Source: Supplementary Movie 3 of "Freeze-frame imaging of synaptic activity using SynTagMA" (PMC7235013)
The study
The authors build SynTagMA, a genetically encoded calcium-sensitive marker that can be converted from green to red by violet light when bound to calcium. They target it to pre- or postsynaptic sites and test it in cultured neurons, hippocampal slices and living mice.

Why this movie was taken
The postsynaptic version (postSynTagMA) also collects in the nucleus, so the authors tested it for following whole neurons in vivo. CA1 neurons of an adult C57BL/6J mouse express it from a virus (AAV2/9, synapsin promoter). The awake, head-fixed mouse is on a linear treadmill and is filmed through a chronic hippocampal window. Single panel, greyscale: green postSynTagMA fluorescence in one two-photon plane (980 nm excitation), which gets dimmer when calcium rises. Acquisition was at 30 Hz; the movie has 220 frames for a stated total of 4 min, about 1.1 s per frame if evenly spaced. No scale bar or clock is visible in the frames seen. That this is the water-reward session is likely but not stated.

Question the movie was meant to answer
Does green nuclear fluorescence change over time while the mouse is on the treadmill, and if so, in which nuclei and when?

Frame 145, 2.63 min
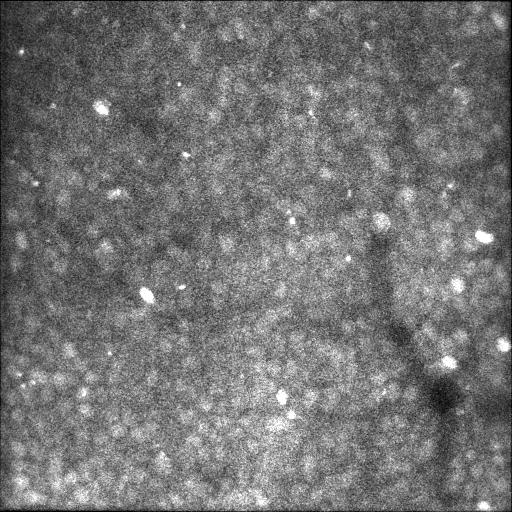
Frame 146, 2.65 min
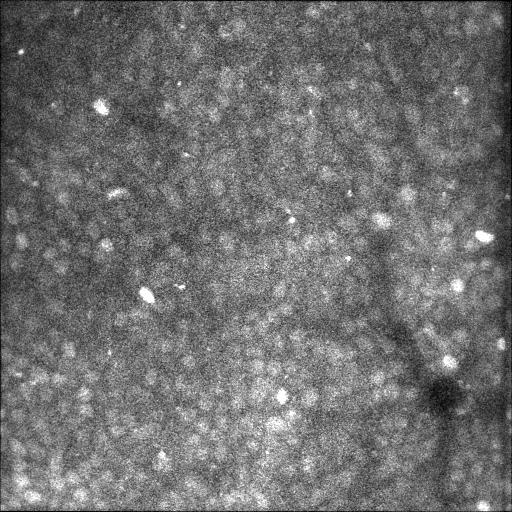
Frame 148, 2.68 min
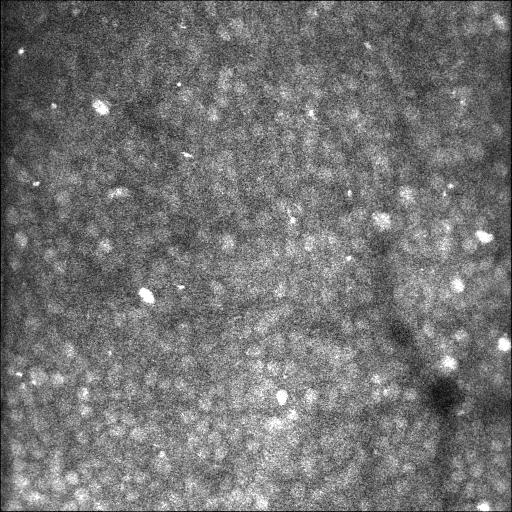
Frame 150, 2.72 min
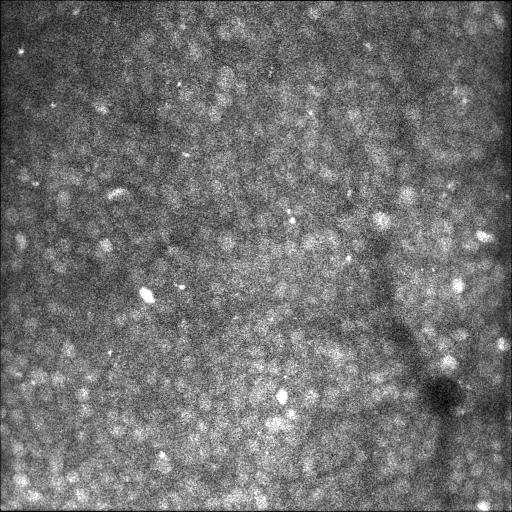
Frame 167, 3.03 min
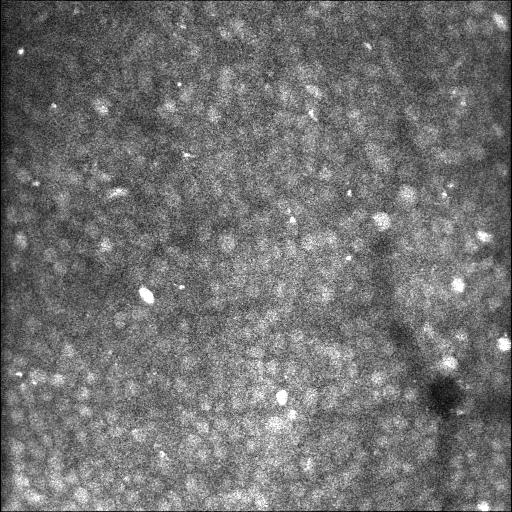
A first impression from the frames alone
A vessel branch stays darker for about 45 s while bright bodies on opposite sides change in opposite directions. In the close-ups the vessel branch leading to the round vessel looks broader and darker in most frames from 2.63 to 3.40 min and fainter from 3.42 min. During this period the body beyond the vessel fades almost completely while the slanted third body slowly returns. The body beyond the vessel is bright again by 3.49 to 3.53 min, once the branch looks fainter. An earlier dark phase, from about 0.60 min, begins as the second body fades. Either the plane tilts slowly, or the vessel dilates (blood-flow regulation) and pushes the tissue. The vessel could therefore serve as an internal depth gauge. It does not obviously explain the first body's loss from 2.08 to 2.35 min, when the branch is less distinct.

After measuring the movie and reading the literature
A dimming nucleus makes a vessel look darker
In this film of a running mouse's hippocampus, a vessel branch seems to darken, but nearly all of the change comes from one cell nucleus lying over it, and a smaller patch beside it, losing their glow, while the vessel itself stays almost the same.

The first reader saw a vessel branch darken late in the film and proposed vessel dilation or a tilting focal plane. The darkening is measurable: contrast rises to 0.27 in frames 145-187 from 0.21, and does the same in frames 30-60. What changes is not the vessel.

In 3 of 3 dips the change is centred on one spot, N1, which loses 23-25% of its brightness, with a smaller spot, N2, below it losing 10-15%; bright-bright controls change by about 1% or less. Along the branch the gain in contrast peaks at N1 and is nearly absent above and below, apart from one lower bin near another dimming spot. With N1 and N2 masked, branch contrast moves only from 0.335 to 0.345, against 0.200 to 0.295 in their pixels. The branch does not broaden, the round vessel keeps its radius and flanking tissue stays in place. N1 has the size and roundness of a nucleus when bright and vanishes when dark; N2 cannot be called a nucleus.

Why N1 dims is not directly testable here: there is no z-stack, plasma dye or second colour. The indicator dims when calcium rises. Thirty-seven neighbours hold steady, and only 5-7 of 384 nuclei fall by over 10% in a dip, no more than in controls. Whole-field texture fails to predict N1 although it predicts a positive control. I put calcium at about 60%. Depth movement stays a serious rival at about 35%: puncta predict both spots weakly, dark segments look slightly more alike, the far field follows the branch more than chance, N2 is predicted by texture in one test, and N1 recovers just as overall brightness steps down at frames 187-188.

The tie to the bright bodies is loose but not zero. In the early bout the beyond body does not fade, and the third body fades instead of returning; in the late bout the third body's correlation with N1 is 0.09. The first body's sudden losses are unrelated. The second and beyond bodies do correlate with whole-branch contrast above circular shifts, and that shared timing is unexplained.

The source paper already reports nuclear dimming during running and plots eight-nucleus averages. Vessel-based depth gauging with dye is also published. What is left is a caution: this branch should not serve as a depth gauge, because an overlying nucleus contaminates it.

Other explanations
1. Small depth shift or tilt moving N1 out of focus: about 35% as main cause. For: the 187-188 step, puncta prediction, texture component 2 and dark-segment similarity. Against: neighbours steady; the number of nuclei changing in the dips, and across the 187-188 step itself (4 down, 8 up of 384), is no larger than in controls.
2. Vessel dilation: about 2%. Against: no widening, stable lumen, flank displacement at most 0.04 px, masked contrast nearly flat. For: masked contrast does rise by 0.010 between bright and dark averages.
3. Light absorption by blood: about 2%. It should shade neighbours too; none falls more than 3.5%.
4. Bleaching or display scaling: about 1%. The dips recover and are local.
5. One cause for branch and all bright bodies: unlikely. The third body drops at frames 23-24, before the branch (about 31-34); the first body drops abruptly at 114-115 and 150-151 and is unrelated to branch contrast (r=-0.04, p=0.84). But whole-branch contrast does correlate with the second body (-0.63) and the beyond body (-0.49), above every circular shift, and the second-body link survives masking (-0.67); slow drift may explain that (inference). For the beyond body the masked branch is not significant (-0.37, p=0.22) while the N1/N2 pixels are (-0.42, above every shift). Some shared timing is therefore real and unexplained.

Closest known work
Nearest: PMC7235013 (opened), same movie and same kind of event, nuclear dimming during running. Left as new: only that one such nucleus overlies a vessel branch and makes it look darker, a point about reading this movie. PMC7318612 (opened, passages): dye-filled vessels as a z gauge in running mice, with a second colour and a reference volume, both missing here; so the depth-gauge idea is already a published method. PMC12119086 (opened, passages): vessel dilation and blood absorption change two-photon fluorescence of surrounding cells; here neighbours are steady. PMC6202339 (opened, passages): CaMPARI2, including imaging its green fluorescence in mouse visual cortex; no vessel question.

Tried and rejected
Gaussian width and lumen radius: no dilation. Flank displacement: none. Black registration borders as a motion gauge: at most 1 px at the threshold used, uninformative. Nearest-neighbour prediction from texture: N1 0.07 (null 95% 0.29), but N2 0.35 exceeds its null of 0.27, a result against pure calcium for N2. Automatic nucleus detection did not pick N1 or N2 (nearest detected centres 19 and 16 px away), so both were tested by hand-placed discs. Calling both spots nuclei, as in my first draft: withdrawn for N2. Far-left field follows branch contrast more than circular shifts do (mean r2 0.032, null 95% 0.019), which favours some shared cause. Bodies topR and edgeR lie near the frame edge and were not used.

